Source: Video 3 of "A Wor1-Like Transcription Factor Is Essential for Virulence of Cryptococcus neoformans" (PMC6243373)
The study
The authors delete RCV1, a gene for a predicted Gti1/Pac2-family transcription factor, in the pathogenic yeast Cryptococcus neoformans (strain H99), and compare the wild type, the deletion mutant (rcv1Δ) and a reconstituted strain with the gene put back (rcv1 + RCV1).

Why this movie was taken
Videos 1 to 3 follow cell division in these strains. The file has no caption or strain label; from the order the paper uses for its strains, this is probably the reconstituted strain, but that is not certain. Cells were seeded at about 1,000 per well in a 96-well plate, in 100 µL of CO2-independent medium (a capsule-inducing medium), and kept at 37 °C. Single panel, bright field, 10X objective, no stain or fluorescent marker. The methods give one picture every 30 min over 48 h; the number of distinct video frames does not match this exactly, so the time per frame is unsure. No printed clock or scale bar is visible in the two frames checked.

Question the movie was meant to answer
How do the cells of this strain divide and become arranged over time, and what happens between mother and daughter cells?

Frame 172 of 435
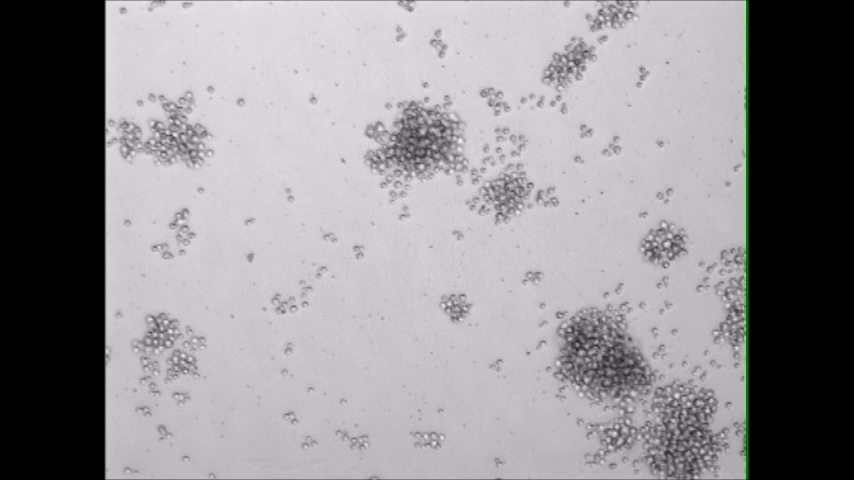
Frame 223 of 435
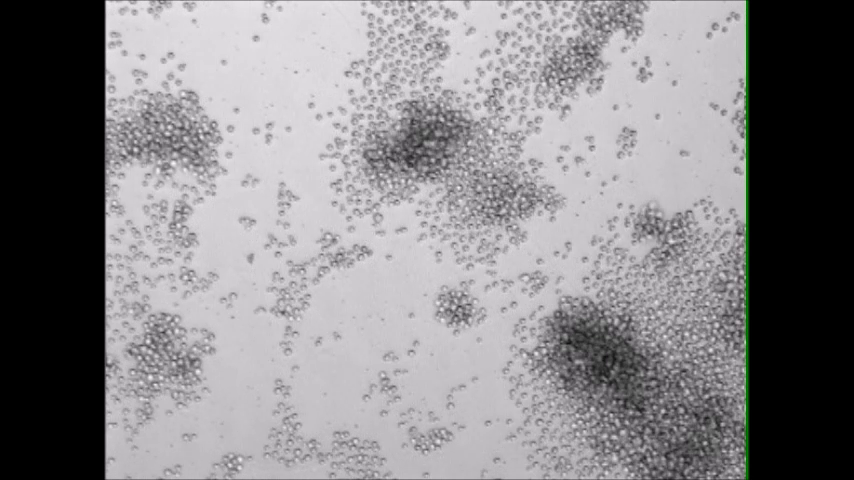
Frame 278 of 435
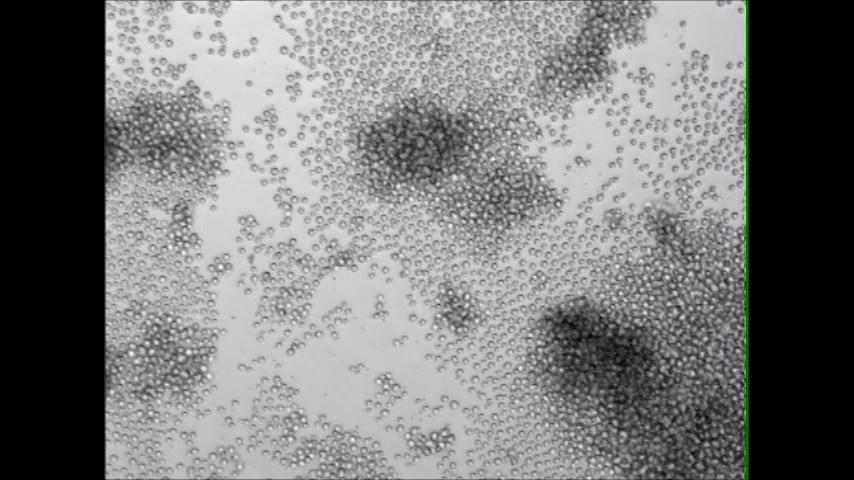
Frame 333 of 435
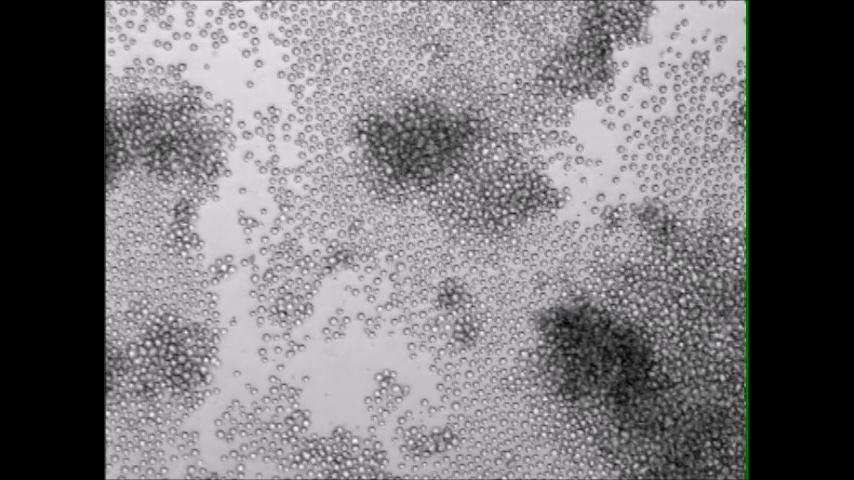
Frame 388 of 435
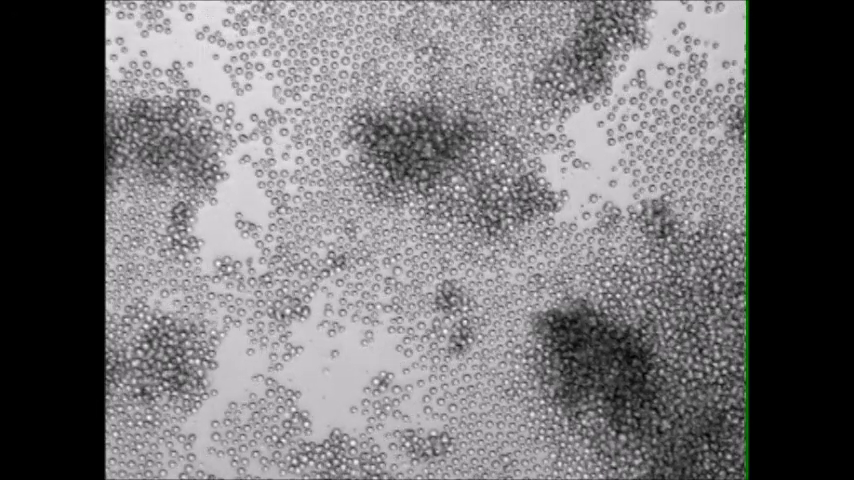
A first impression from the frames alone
Even spacing appears before the layer is full, then tightens. Seen: around frames 187 to 211 the separate cells already lie at fairly regular distances with clear gaps, while open ground remains. The gaps later shrink as cells are added. Inference: a hard capsule shell of fixed thickness would give one contact distance only on crowding. Regular spacing while still sparse suggests soft or longer-range repulsion, such as hydrated charged polysaccharide, shed polysaccharide between cells, or active spreading pressure from budding. Visual regularity has not been tested against random placement.

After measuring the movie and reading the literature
Yeast gaps fit contact spacing, not long-range repulsion
In three single-layer patches of this movie, the preferred distance between yeast cells did not shrink (about 8.5 to 9.5 pixels throughout) as the patches filled, and sparse patches were no more orderly than chance non-overlap, so the visible gaps do not need a long-range push between cells.

What is untested comes first: nothing in these files shows the capsule, and no acapsular strain, stain or salt change was filmed. The cause of the gaps is therefore inference.

Budding cells of this capsule-forming yeast leave their piles and form single layers with visible gaps. The first reader saw even spacing before the layer filled, then tightening, and proposed soft or longer-range repulsion. I measured three layers of this movie.

If cells pushed on each other at a distance, their preferred distance should shrink as more arrive. The first pair-correlation peak showed no clear fall in 3 of 3 layers while density rose 2.3- to 4-fold: 8.9 to 8.6 px (n=44 and 142 cell observations), 8.5 to 9.5 (98 and 290) and 9.4 to 9.5 (57 and 298). The first interval is wide. Against this, the nearest-neighbour median did fall in 2 of 3 layers, by 1.1 and 1.5 px. In the first of them, non-overlapping discs alone predict a fall of 1.2 to 2.2 px, and long-range repulsion 3.6 px. So there is modest tightening, but of the kind crowding alone gives.

The second prediction is unusual order while sparse. None of 3 sparse or half-filled states matched the simulated repulsion, which the test detected easily. Their CV was 0.145-0.307, near or above hard discs, against about 0.09-0.10 with repulsion.

Contact-range exclusion is thus best supported. Whether a coat sets the contact is less clear. Full layers peak at 9.3-9.4 px, beyond 7-px discs (7.8), but early layers fit 7-px discs at least as well as 8.7-px discs, and the spacing-to-body ratio is smaller than the paper's capsule volumes predict. The presumed wild-type movie shows gapped layers, and the presumed mutant shows touching clumps, yet the mutant also fails to separate, and its clumps resist sonication (Fig S4), so it cannot isolate the capsule.

Other limits: repeated cells, compression banding in the first sheet, no scale bar, unlabelled strains and one movie each.

The paper describes detachment and drifting but no spacing (Figs 2, 3, S3, S4 viewed). The nearest related paper opened, PMC4478440, describes a soft charged capsule on single cells. What remains new is only a small spacing measurement with an ordinary explanation.

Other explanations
1. Long-range repulsion by charged or shed polysaccharide: predicts early peaks of 13.6-14.6 px and CV near 0.10; not seen in 0 of 2 early layers' peaks (8.9, 8.2). Only one repulsion law simulated. About 7%. Short-range soft contact is not excluded.
2. Bare walls in contact, gap being optical: fits sparse A, B early and B mid as well as or better than a coat, but puts the full-layer peak at 7.8 px against 9.3 (A) and 9.4 (B late). About 25%.
3. Spreading pressure from budding: not tested by tracking; loose cells change position between pictures and the paper says solitary cells drift. Contributor, about 15%.
4. Artefact: little stretch, neighbour distances similar in three directions; the 8-px comb weakens sheet A only by measurement, B and C not tested for it. About 5% as the whole explanation.
5. The impression of tightening: voids filling, hard-disc statistics, and larger visible bodies (7.2 to 9.1 px in B, 8.0 to 9.2 in C, possibly focus).

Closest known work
Nearest: PMC4478440 (opened, passages), review of capsule elasticity and zeta potential: capsule is a deformable, charged shell. Same: an unseen soft coat is expected. Differs: single cells, no distances between cells in layers. PMC6243373 (source, opened): same movies and capsule ratios, no spacing. PMC6222054 (opened, passages): capsule enlarges volume without much mass; settling, not lateral spacing. PMC7957021 (opened, passages): budding and capsule reorganisation; not arrangement. PMC8942833: opening in search list only. Left as new: only the spacing measurement itself, of three layers in one movie. Five searches found no direct match.

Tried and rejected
Global darkness cut-off dropped most of the dense layers, replaced by fixed regions; in that pooled run nearest-neighbour median also fell with local density and CV was often above the disc controls. Dark-blob detector found specks, replaced. One run gave no output. Region C before frame 219 has too few cells and includes specks. Mutant CVs are inflated by specks; only medians used. Random sequential discs jam near 8 px when dense, so Monte Carlo discs used. My first draft said spacing does not tighten by any measure; a check shows the nearest-neighbour median does in 2 of 3 layers, so this is narrowed.

